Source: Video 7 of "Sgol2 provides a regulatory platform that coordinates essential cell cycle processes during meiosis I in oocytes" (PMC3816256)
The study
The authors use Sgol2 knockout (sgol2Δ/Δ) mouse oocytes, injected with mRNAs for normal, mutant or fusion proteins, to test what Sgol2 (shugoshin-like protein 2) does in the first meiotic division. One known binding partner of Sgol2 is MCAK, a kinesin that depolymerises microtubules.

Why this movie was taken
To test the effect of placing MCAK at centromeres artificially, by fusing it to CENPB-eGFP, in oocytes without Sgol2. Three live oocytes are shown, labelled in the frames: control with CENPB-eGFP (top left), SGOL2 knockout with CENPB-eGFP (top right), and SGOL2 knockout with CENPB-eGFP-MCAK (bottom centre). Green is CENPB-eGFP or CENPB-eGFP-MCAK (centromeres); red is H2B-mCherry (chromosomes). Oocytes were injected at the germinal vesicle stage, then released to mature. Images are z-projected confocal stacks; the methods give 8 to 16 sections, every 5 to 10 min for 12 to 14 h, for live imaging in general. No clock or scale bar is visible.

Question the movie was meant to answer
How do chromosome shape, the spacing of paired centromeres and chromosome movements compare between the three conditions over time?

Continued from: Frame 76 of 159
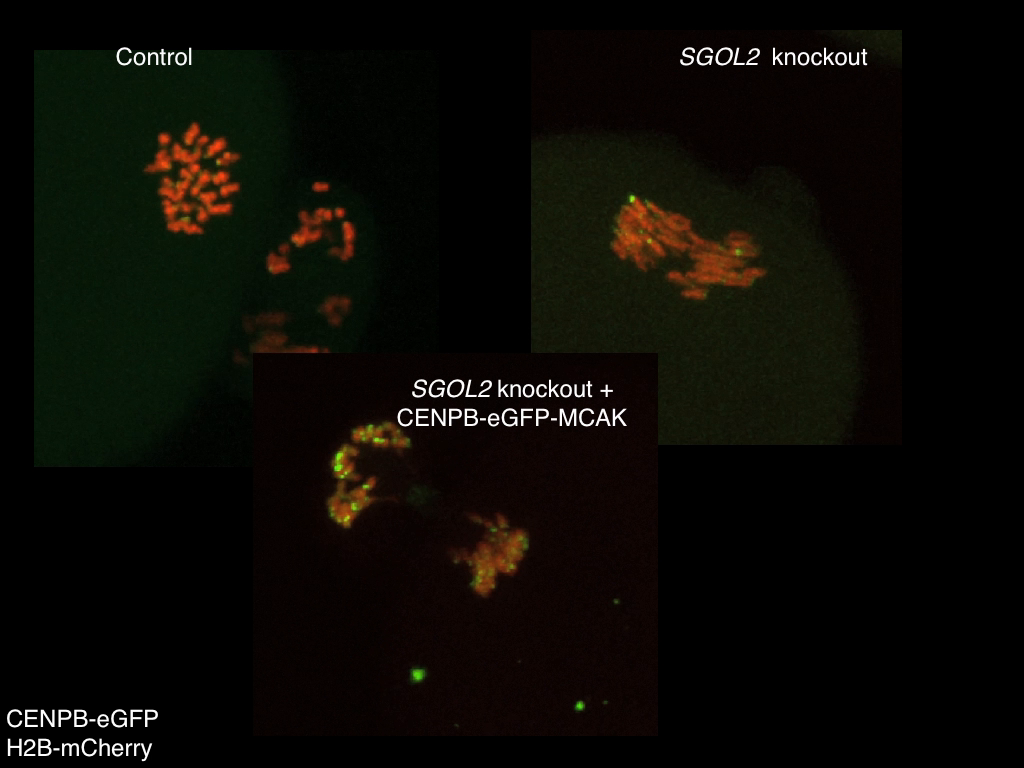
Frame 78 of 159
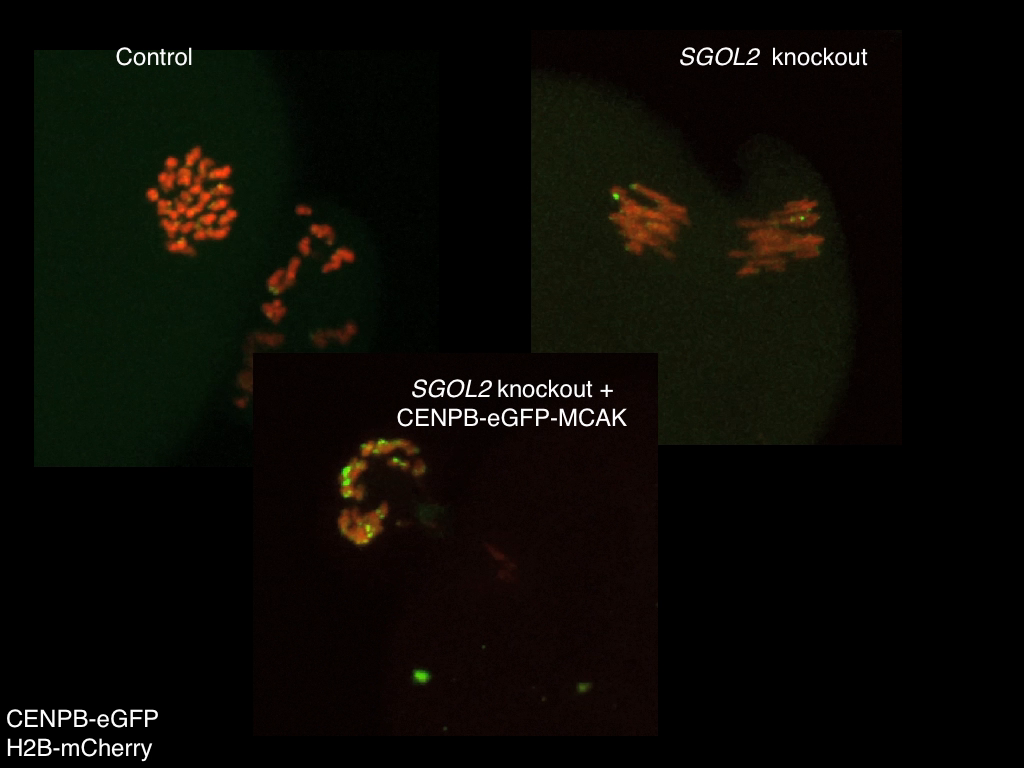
The plain knockout oocyte is carrying anaphase I through quickly and starting cytokinesis. Its two sets, which nearly touched, now lie well apart, and the cortex has grown from a slight bulge into a broad lobe around the outer set, with a deep notch on one side where the furrow is probably forming. The chromosomes stay long and parallel to the direction of travel, and the brightest centromere foci sit toward the outer ends, as expected if arms trail behind pulled centromeres. Homologues thus segregate in order without Sgol2; whether sister centromeres remain joined cannot be seen.

With tethered MCAK, the set kept in the oocyte abruptly fades to a faint wisp, almost certainly by leaving the imaged depth. The set in the polar body remains a curved, segmented arc, while a small chromatin fragment still lags near the midzone patch at the neck.

The control's retained dyads stay arrayed. Its polar body clusters break into scattered clumps, supporting drift rather than division.

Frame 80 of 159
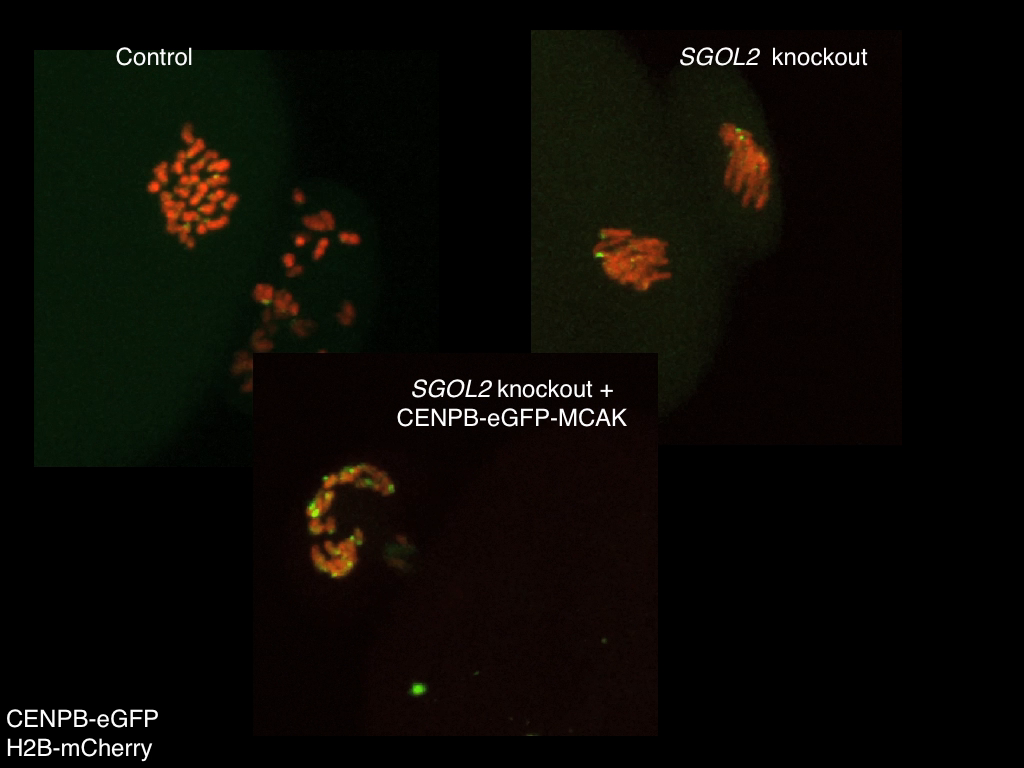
The plain knockout oocyte is moving from anaphase toward late anaphase as its polar body forms. Its chromosome sets lie only slightly farther apart, so most of the poleward movement is over. Their shared axis has swung obliquely, together with the cortical lobe, suggesting that the spindle or whole oocyte turned. The lobe now has a shallow indentation on its other flank as well, as expected if a ring-shaped furrow is closing around the spindle midzone. Both sets look a little more compact, but the arms remain long and trail toward the midzone, with the brightest foci at the outer ends. No chromosomes visibly lag.

With tethered MCAK, the set in the polar body stays a curved chain but opens gaps, so its chromosomes are not packing into one compact mass. The midzone patch stays at the neck, beside the dark cleft that separates the lobe from the oocyte, and dim chromatin now overlaps it, consistent with chromosomes caught where the cell should divide. The set kept in the oocyte remains out of view.

The control's retained dyads stay arrayed, and its polar body chromosomes merely rearrange.

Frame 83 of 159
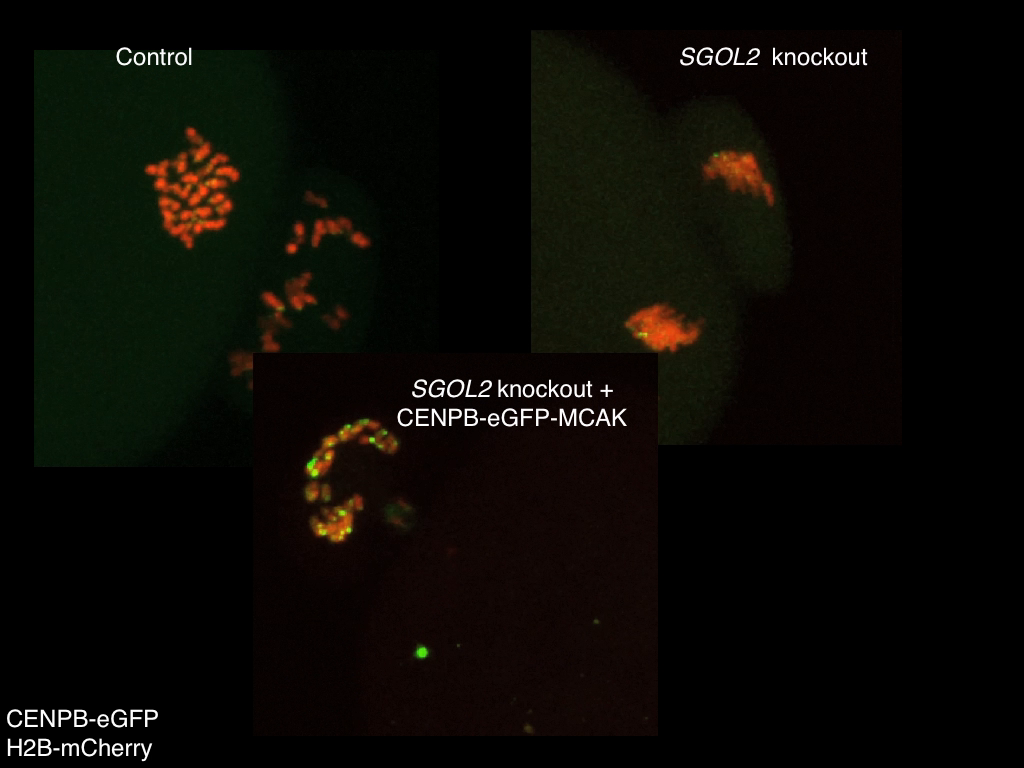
The plain knockout oocyte is reaching telophase I as its polar body takes shape. Each chromosome set has condensed from separate trailing arms into a denser mass with a frayed edge, as expected once poleward pulling ends and the chromosomes bunch together. The sets lie somewhat farther apart, through late spindle elongation or less tilt in depth, so poleward separation was perhaps less complete than I said. Their axis keeps swinging, and the cortical lobe is now a clearer oval, indented on both flanks, consistent with a closing furrow. No lagging chromosomes are visible.

With tethered MCAK, the polar body's set still fails to pack together. It remains an open arc in which more short bodies and discrete centromere foci can be resolved, although whether these are dyads or single chromatids is unclear. The arc, midzone patch and bright aggregate move in step, so this shift is probably cell drift. Dim chromatin still flanks the patch at the neck, supporting persistent laggards.

The control's dyads stay arrayed, while its polar body chromosomes only rearrange.

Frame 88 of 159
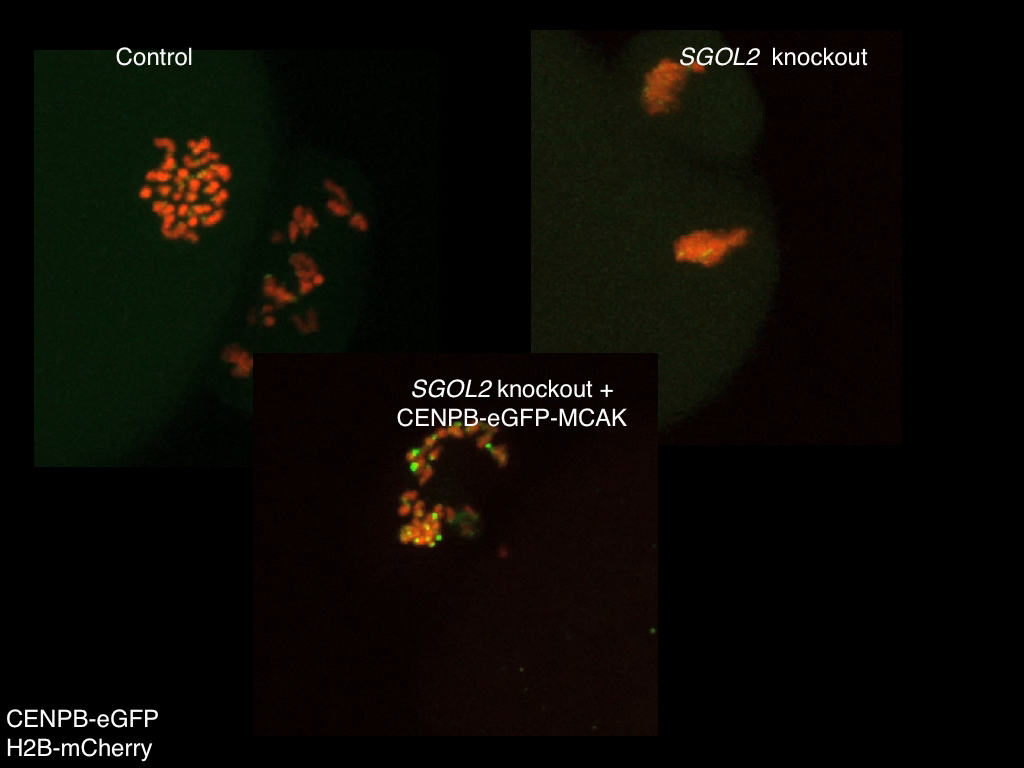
The plain knockout oocyte is finishing telophase I. Its chromosome sets stay about the same distance apart, so poleward separation has probably ended, while the cortical lobe rounds into a more distinct polar body with a deepening cleft on its outer flank. The oocyte's set packs from a frayed mass into a dense wedge with one arm group projecting sideways, and no chromosomes lag visibly. The sets' axis swings further together with the polar body, so the oocyte is turning.

With tethered MCAK, the set kept in the oocyte reappears briefly as a loose arc just across the cleft and then fades to a faint spot, confirming that it had left the imaged depth. The fusion protein patch lies between the sets at the neck, supporting a midzone or midbody location. It now sits closer to the polar body's set, and the bright aggregate disappears, probably because the cell is tilting. The polar body's set remains an open, gappy arc, so poor clustering persists.

The control's retained dyads gather into a rounder array without separating; those in its polar body only rearrange.

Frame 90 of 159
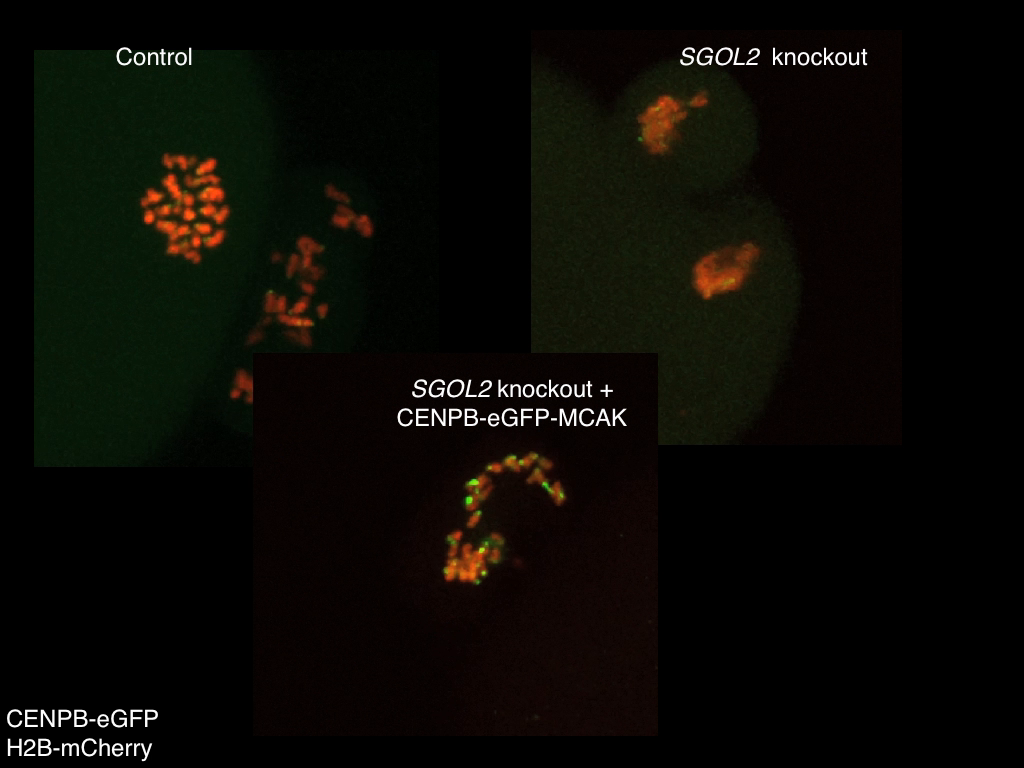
The plain knockout oocyte is in late telophase I, and its kept chromosomes are rearranging. Between two successive images the dense wedge opens into a ring-like mass with a paler centre. The chromosomes are probably arranged around remaining spindle microtubules, although turning toward an end-on view would look similar. The polar body's set also loosens slightly, with one piece projecting from it. The polar body is rounder and the clefts on both flanks are clearer, consistent with a tightening furrow, but closure cannot be seen.

With tethered MCAK, the polar body's set remains a thin chain ending in a clump, with more gaps between its short bodies, and a dark cleft still parts the lobe from the oocyte. The faint fusion protein patch now lies against the clump, with chromatin and discrete foci on it. It is probably still midbody material with a few lagging centromeres, brought closer in projection as the lobe turns. The kept set has almost vanished.

The control's dyads stay in a round array, as expected in meiosis II arrest.

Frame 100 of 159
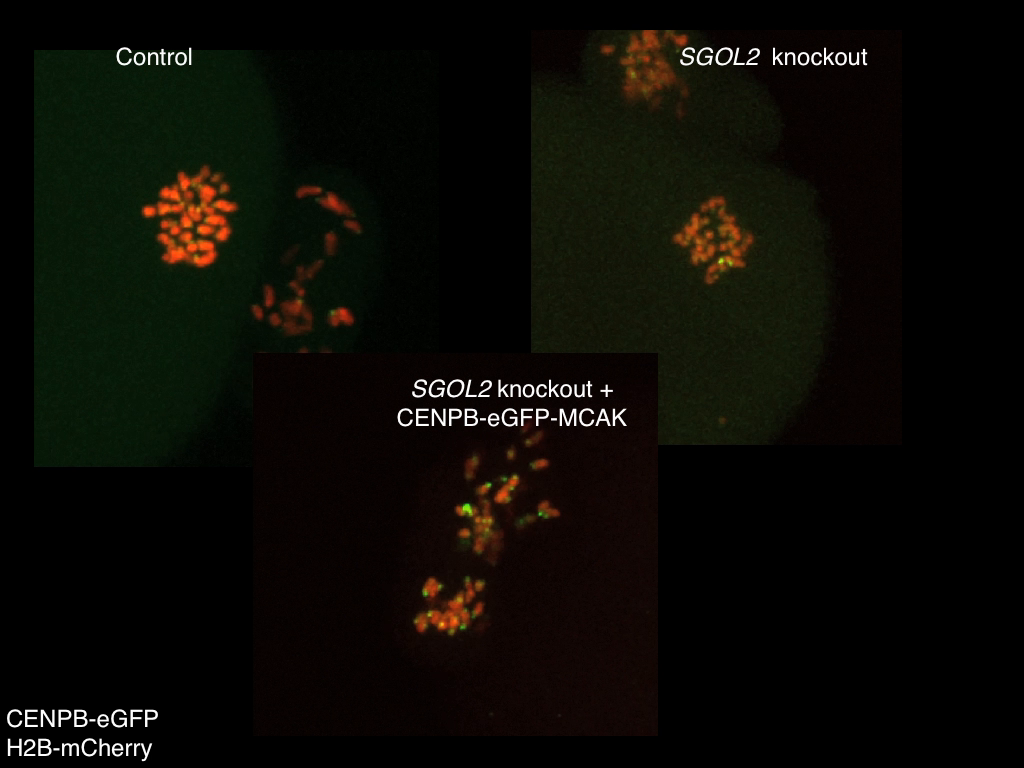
The plain knockout oocyte is leaving telophase I, and its kept chromosomes now separate into individuals. The dense ring-like mass first becomes a notched, frayed clump, then spreads fairly quickly into a rounded field of many small bodies, as a forming meiosis II spindle may do. In other work sgol2Δ/Δ oocytes form single chromatids at this division, because centromeric cohesin is no longer protected (PMC5457479). That is probably so here, but the image does not show it: the bodies look a little smaller than the control's yet are no more numerous, and sister pairs cannot be resolved. The polar body's set disperses similarly while drifting partly out of view.

With tethered MCAK, the polar body's chain thins and breaks, leaving a loose scatter of short bodies separated by a gap from the compact clump. The dark cleft between this lobe and the oocyte narrows and has almost gone by the end, so either the polar body is rejoining the oocyte or it is turning in front of or behind it. Scatter inside a polar body says little about meiosis II, since no organised spindle need hold these chromosomes.

The control's dyads stay tightly arrayed, consistent with arrest and intact sister cohesion.

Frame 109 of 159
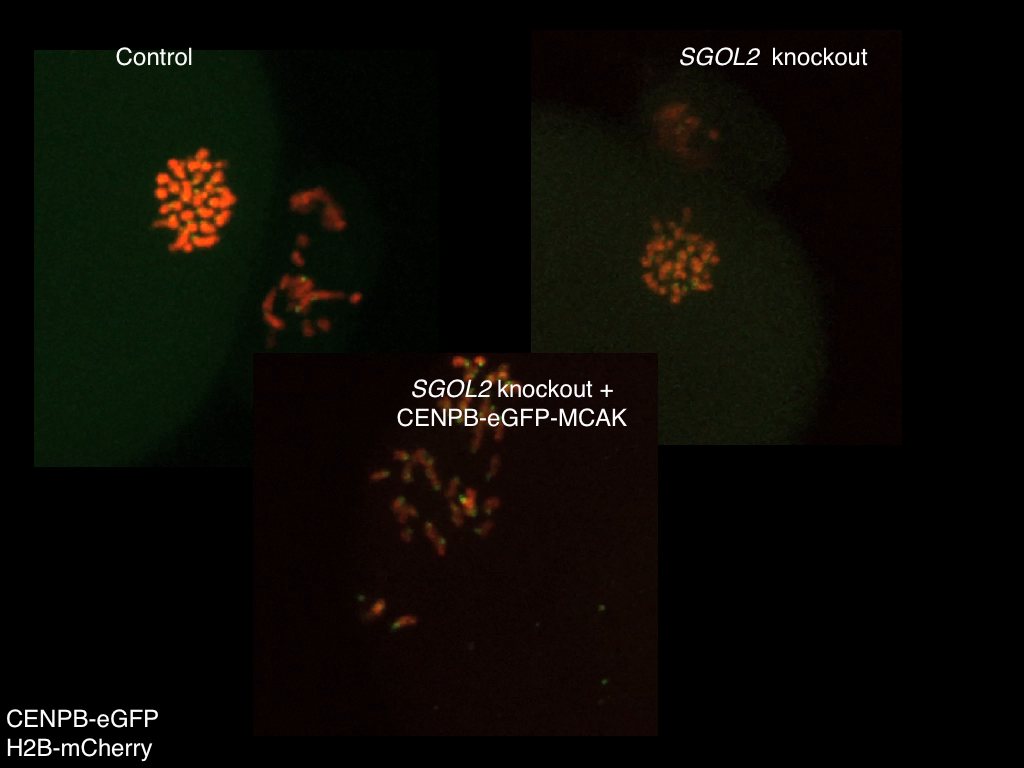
The oocyte with tethered MCAK loses its separate polar body outline. Where a lobe and cleft had been, one smooth cortex now encloses all the chromosomes in view, so the polar body has probably been taken back after incomplete cytokinesis, perhaps because chromatin stayed at the neck; a lobe hidden by turning in depth is the alternative. Its chromosomes meanwhile scatter instead of assembling into an array. The clump loosens quickly and dims, then its bodies spread into a long, open field with the scattered ones, and two short rods are left behind as the rest shift away. Some of these may belong to the kept set, since the two can no longer be told apart. Many are short rods with a fusion protein focus at one end, as expected for telocentric mouse chromatids. Lost sister cohesion without Sgol2 is likely, but dyads seen side-on are not excluded.

The plain knockout's small bodies stay in a rounded field, with a few straying toward the polar body, so something, probably spindle microtubules, still gathers them. Its polar body set fades, probably by leaving the imaged depth.

The control's dyads remain tightly arrayed in apparent arrest, while its polar body chromosomes bunch into chains.

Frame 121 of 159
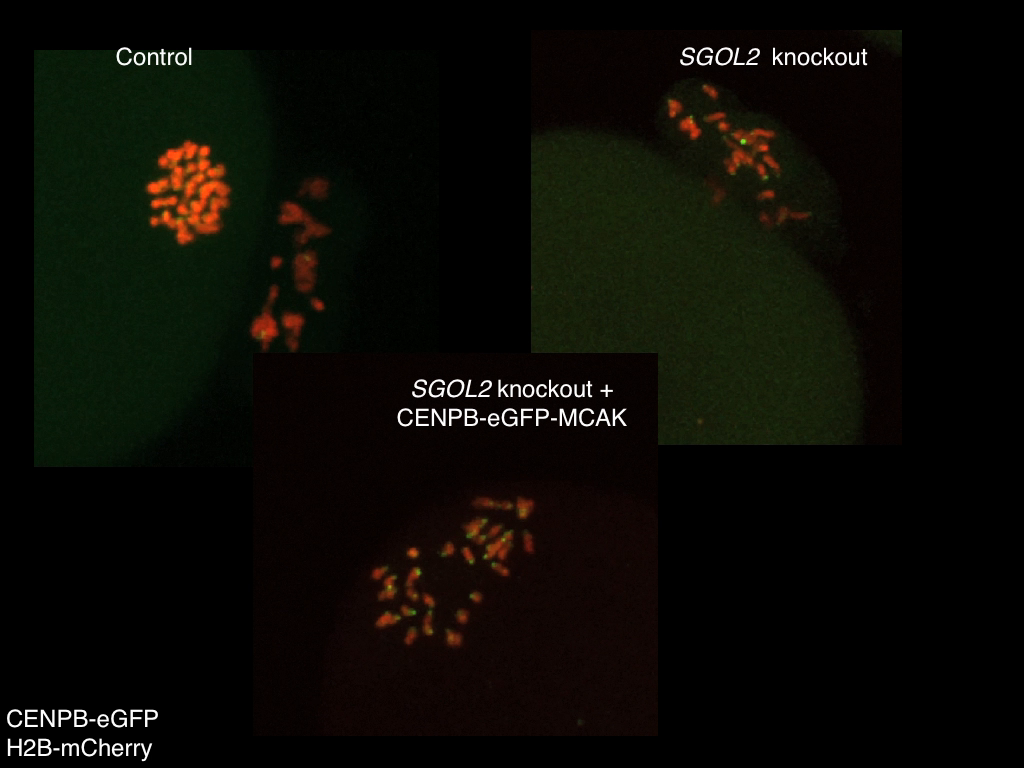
In the oocyte with tethered MCAK, the short bodies still fail to form a meiosis II plate. Their long, open field bends into an arc and ends as two loose groups with stragglers between them, while the whole set drifts. The rods keep fusion protein foci mostly at one end and are not visibly paired, which fits separated sister chromatids that cannot biorient. The grouping does not look like an ordered anaphase. The two rods left behind vanish early, by rejoining the set or leaving the imaged depth, so they are weaker evidence of independent movement than I suggested.

The plain knockout's kept chromosomes stay gathered, then disappear abruptly just as the polar body's sharpen, almost certainly through a change in imaged depth. This confirms that the polar body had faded for the same reason. Its chromosomes are scattered, mostly individual rods, consistent with lost sister cohesion there too.

In the control, one dyad briefly strays from the array and appears to rejoin it, suggesting a working spindle; the rest remain arrested.

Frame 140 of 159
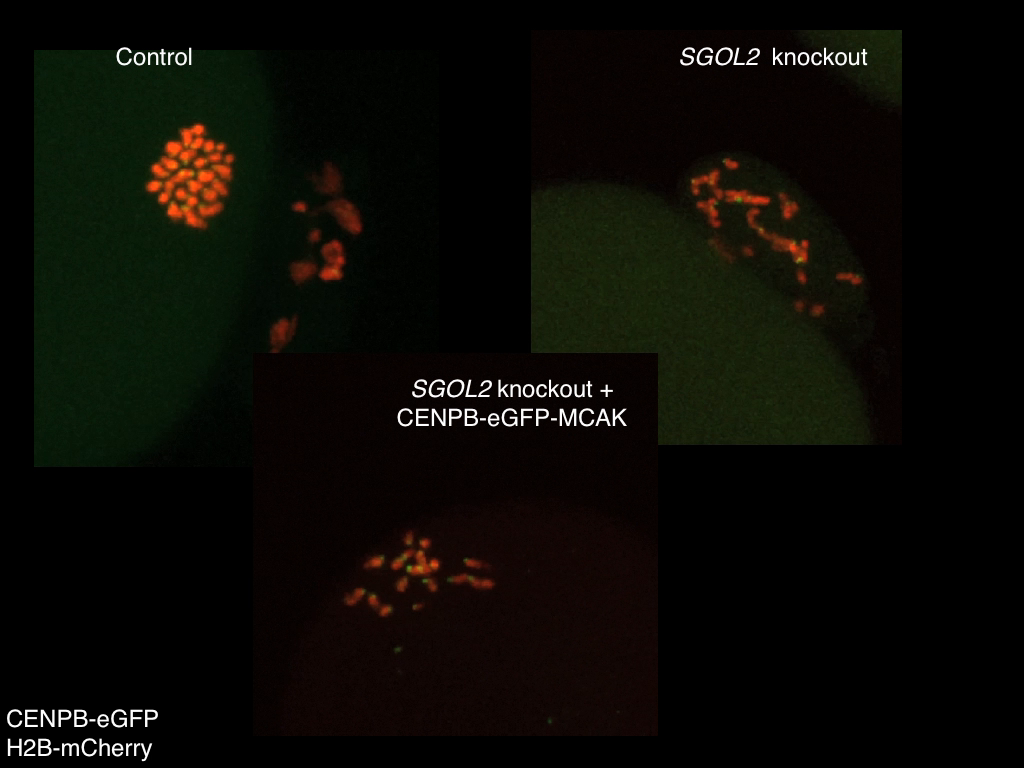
The chromosomes of the oocyte with tethered MCAK keep regrouping without ever forming a meiosis II plate. Their arc flattens beneath the cortex, the two groups become loose rosettes that touch, and the clusters then part and re-form. Several rods point their fusion protein foci toward a shared centre, as one-sided pulling on single chromatids would produce, so microtubules probably still act on them. This also supports my view that the earlier two groups were not an ordered anaphase. Far fewer bodies are visible by the end, most likely because some have left the imaged depth.

The plain knockout's kept chromosomes stay out of view, so their arrangement cannot be judged. Those in its polar body spread along its length into thin chains, consistent with no spindle gathering them.

The control's dyads become more evenly spaced in a tight array and do not separate, consistent with a stable spindle, intact sister cohesion and meiosis II arrest. Its polar body chromosomes bunch into rounded clumps, perhaps early degeneration.

